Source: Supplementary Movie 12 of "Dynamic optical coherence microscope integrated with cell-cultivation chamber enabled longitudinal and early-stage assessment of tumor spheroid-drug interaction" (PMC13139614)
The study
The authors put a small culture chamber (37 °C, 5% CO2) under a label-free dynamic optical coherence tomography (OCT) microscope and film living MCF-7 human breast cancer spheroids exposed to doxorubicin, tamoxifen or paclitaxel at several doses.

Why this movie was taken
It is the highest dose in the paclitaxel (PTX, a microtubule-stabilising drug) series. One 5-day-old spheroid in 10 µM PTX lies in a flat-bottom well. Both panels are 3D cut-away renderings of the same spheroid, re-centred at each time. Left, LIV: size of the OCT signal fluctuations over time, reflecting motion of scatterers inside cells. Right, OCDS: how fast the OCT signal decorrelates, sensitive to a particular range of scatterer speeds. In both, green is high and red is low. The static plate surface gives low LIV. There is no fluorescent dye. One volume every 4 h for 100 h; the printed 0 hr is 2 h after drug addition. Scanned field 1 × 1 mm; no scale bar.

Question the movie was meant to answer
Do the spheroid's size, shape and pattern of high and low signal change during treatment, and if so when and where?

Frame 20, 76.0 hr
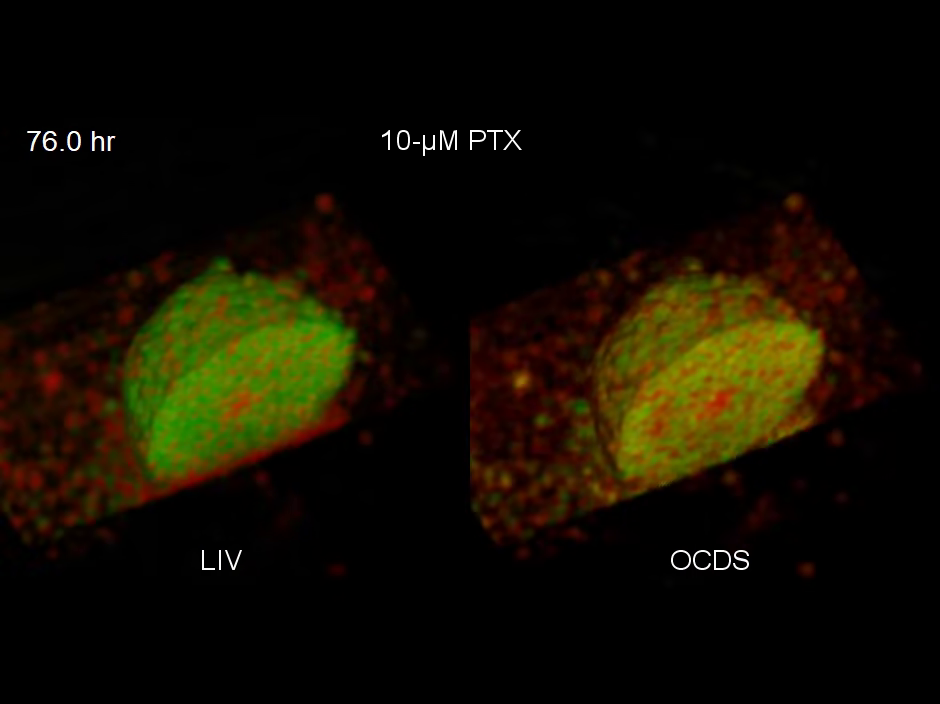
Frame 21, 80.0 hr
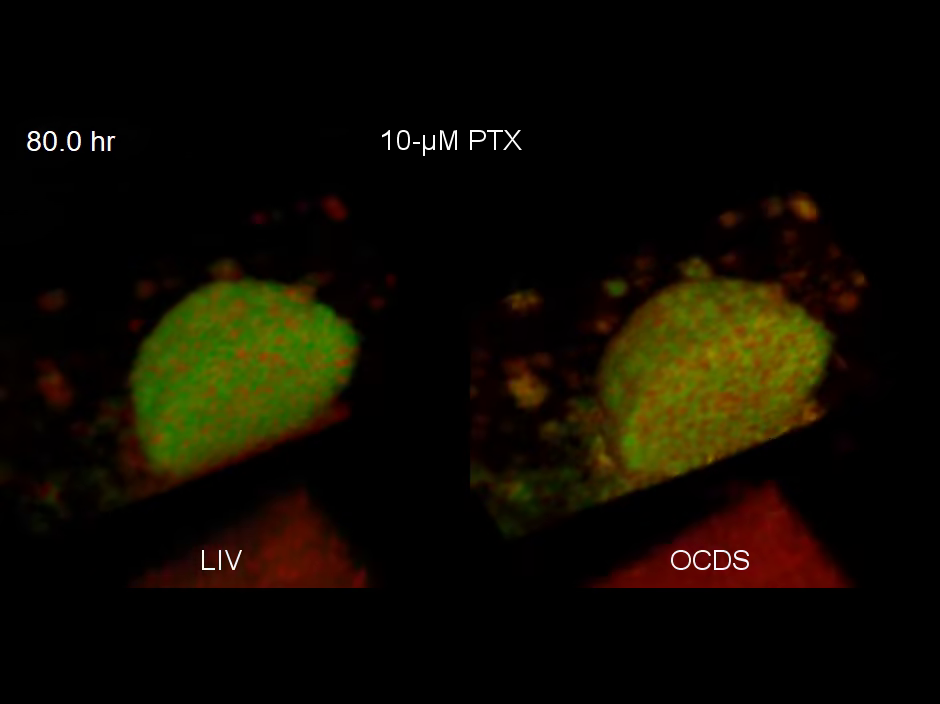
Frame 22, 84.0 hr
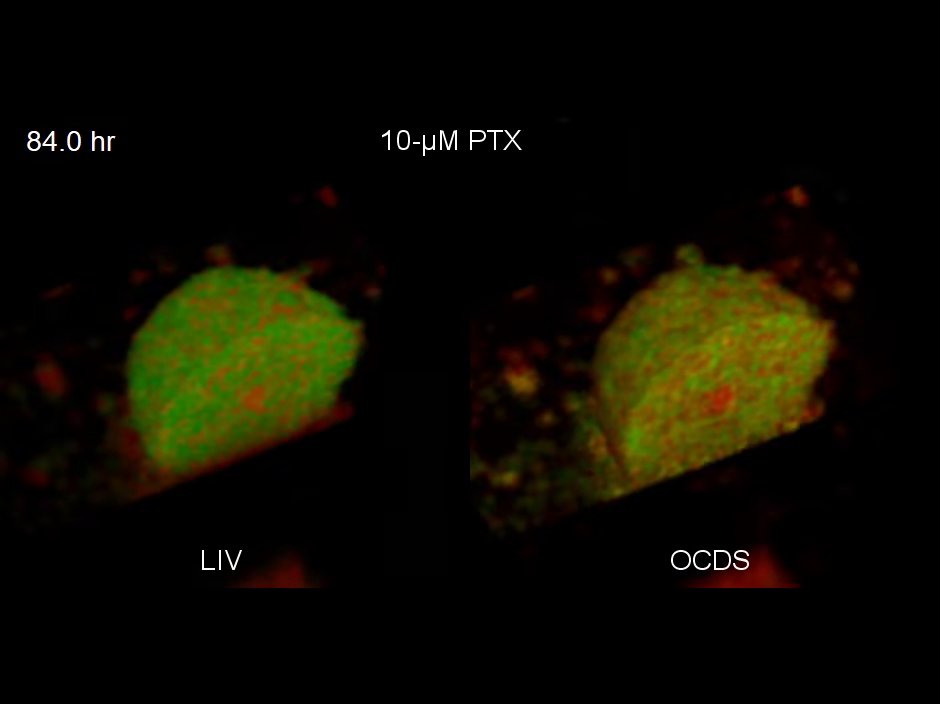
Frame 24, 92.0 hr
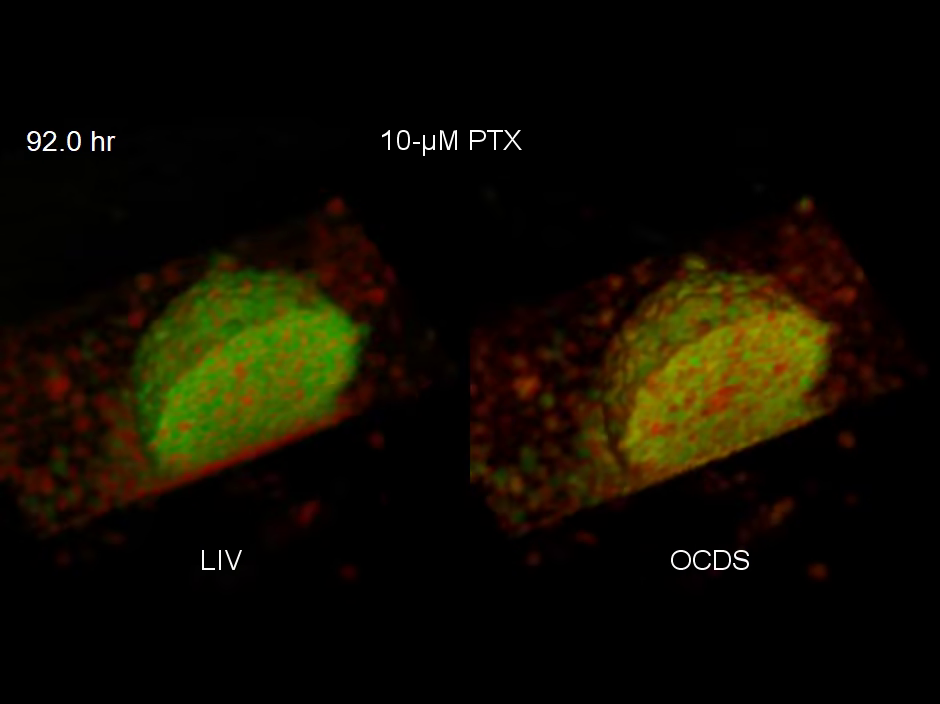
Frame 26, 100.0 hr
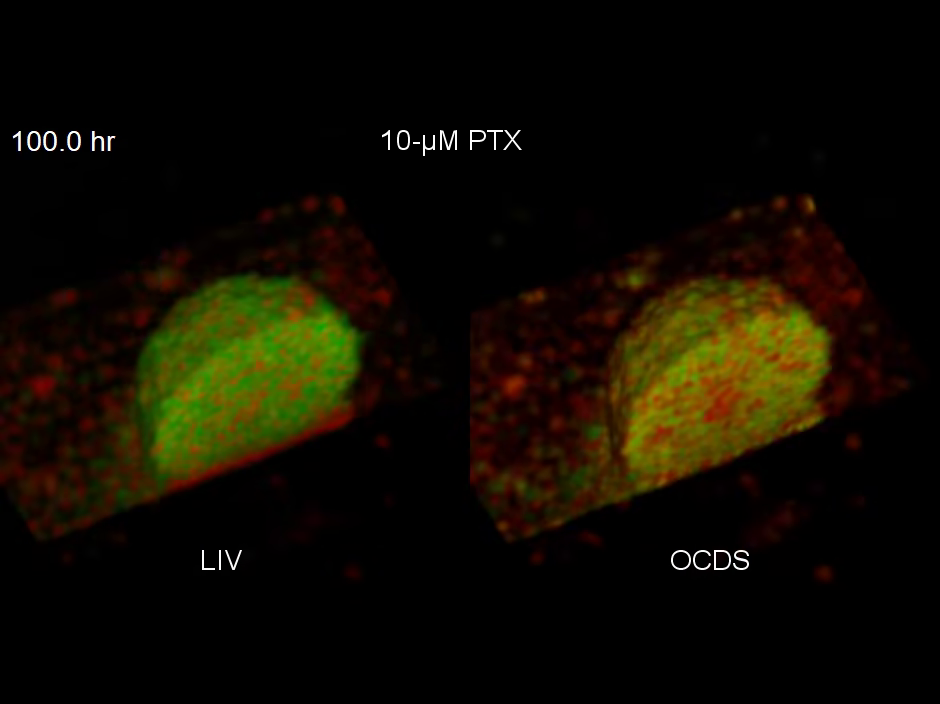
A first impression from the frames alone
Late in treatment the core disperses in LIV while its low-OCDS zone stays and widens. Seen: until 88 hr the core is a compact patch low in both measures whenever it is in the section. At 92 hr it has no distinct LIV patch but keeps a ragged low-OCDS patch. At 96 hr the OCDS patch is clearly wider, with a modest LIV patch. At 100 hr LIV is again only fine specks while low OCDS stays broad, although little dome lies behind the cut, a position that hid the core at 64-72 hr. Inference: scatterers in the centre changed from nearly static to moving outside the OCDS speed range, for example as contents of dying cells become free to diffuse. Slowing at the core margin together with a shifted section could imitate part of this. An untreated spheroid in the companion movies also forms a low-OCDS core by 88-100 hr, so the widening need not be drug-specific; the LIV/OCDS mismatch is the less expected part.

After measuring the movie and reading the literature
Tumour spheroid core: slow-motion zone widens late
Late in one high-dose paclitaxel spheroid the central zone that scores low on a speed-selective motion measure widens while the same spot stays only slightly low on a motion-size measure; three companion spheroids, one of them untreated, show the split much more strongly, and the authors already report it for two of those.

The centre of this paclitaxel-treated spheroid carries a low-motion core from the first frame. The claim was that late in treatment this core disperses in LIV while its low-OCDS zone widens. The second half holds in 2 of 3 late frames: the low-OCDS patch is 897 px at 88 h, 581 at 92 h, 1653 at 96 h and 1102 at 100 h. The first half does not hold as stated. LIV at that spot is still lower than in all 400 comparison discs at 92 and 96 h, and lower than 99.3% of them at 100 h. LIV contrast alternates (-0.20, -0.11, -0.22, -0.10 at 88-100 h), and at 96 h it matches 84-88 h. Relative to the LIV-OCDS relation of 48-88 h, the late frames are weaker in LIV by 1.2, 1.3 and 1.9 SD: same direction, none decisive. The authors' en face view does look split at 100 h, so a modest mismatch is probable but small.

The split is far clearer elsewhere. In 3 of 5 other movies, the untreated control of this series and 0.1 and 1 uM PTX, the late low-OCDS core has LIV above its surround (+0.25, +0.18 and +0.10 at 100 h). Another untreated control keeps both measures low together, so the method does not force a split. A second 10 uM spheroid grows a broad low-OCDS zone but keeps a low-LIV centre at 100 h, against the finding. High dose is therefore not required, and neither 10 uM movie shows the inversion. Stage of core death may govern it (inference).

The proposed mechanism is already in print. The source paper describes high-LIV cores in control and 0.1 uM spheroids, shows high swiftness there, and suggests contents leaking from necrotic cells move fast. An earlier paper showed by faster sampling that low late-OCDS in spheroid cores can mean fast decay, and another reported low-OCDS domains absent from LIV under paclitaxel.

What remains untested is whether fast motion explains the 10 uM core. No decorrelation curve, swiftness map or death stain exists for it, and rendered movies cannot supply them. Slowing at the margin of a persisting core is nearly as likely, since whole-spheroid OCDS also falls late, and the unregistered section can account for much of the LIV flicker. I rate this a weak, partly confirmed instance of something the source paper reports more clearly in sister spheroids.

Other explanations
1. Slowing or merging low-OCDS specks around a persisting static core, about 35%. For: LIV still low at the core; whole-spheroid OCDS falls and OCDS-low volume rises after about 80 h at 10 uM (Fig. 6), and in Study 2 after about 60 h (Fig. 8); authors link PTX to impaired microtubule transport. Against: low-LIV area does not grow with the OCDS zone.
2. Section-plane shift plus rendering noise, about 25% as main cause of the apparent LIV loss. For: LIV alternates -0.20, -0.11, -0.22, -0.10; both measures faded together at 64-72 h; late frames are within 2 SD of the earlier LIV-OCDS relation. Against: OCDS stays strong at 92 and 100 h, and Fig. S3 agrees by eye at 100 h.
3. Effect specific to 10 uM PTX: under 5%, since the split is stronger in 3 companion spheroids, one untreated.

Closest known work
Nearest: PMC13139614 (the source, opened): same split, same explanation, in control and 0.1 uM PTX. PMC10505213 (opened): low late-OCDS in spheroid cores with high LIV (HT-29) or low LIV (MCF-7), shown by faster sampling to be fast decay in both, attributed to necrosis in progress; differs in having no 10 uM PTX time course of a single core. PMC10858208 (opened): PTX-treated MCF-7 with low-OCDS domains not seen in LIV, larger at higher dose, and the red core gone by day 6 at 1 and 10 uM; separate spheroids at three days. PMC8606131: search hit only, not opened.
Left as new: only the measured core time course in one 10 uM spheroid, with a mismatch too small to stand alone.

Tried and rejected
LIV dispersal as a steady late event: rejected (LIV contrast at 96 h equals 84-88 h; core LIV low in 3 of 3 late frames against random positions). LIV inversion at 10 uM: looked for, 0 of 2 movies. Significant LIV/OCDS decoupling in late frames: not reached, 0 of 3 beyond 2 SD. PTX specificity: rejected. Universal ageing effect: rejected, the Movie 1 control stays matched. Replication in the second 10 uM spheroid: OCDS area about 145 px (0-8 h) to 1786 px (72-80 h), then 1154 px (96-100 h), while LIV contrast goes from -0.27 to -0.10 to -0.14, but a low-LIV patch is clear at 100 h and in Fig. S4; segmentation there is rougher. Searches gave no paper on this exact case.

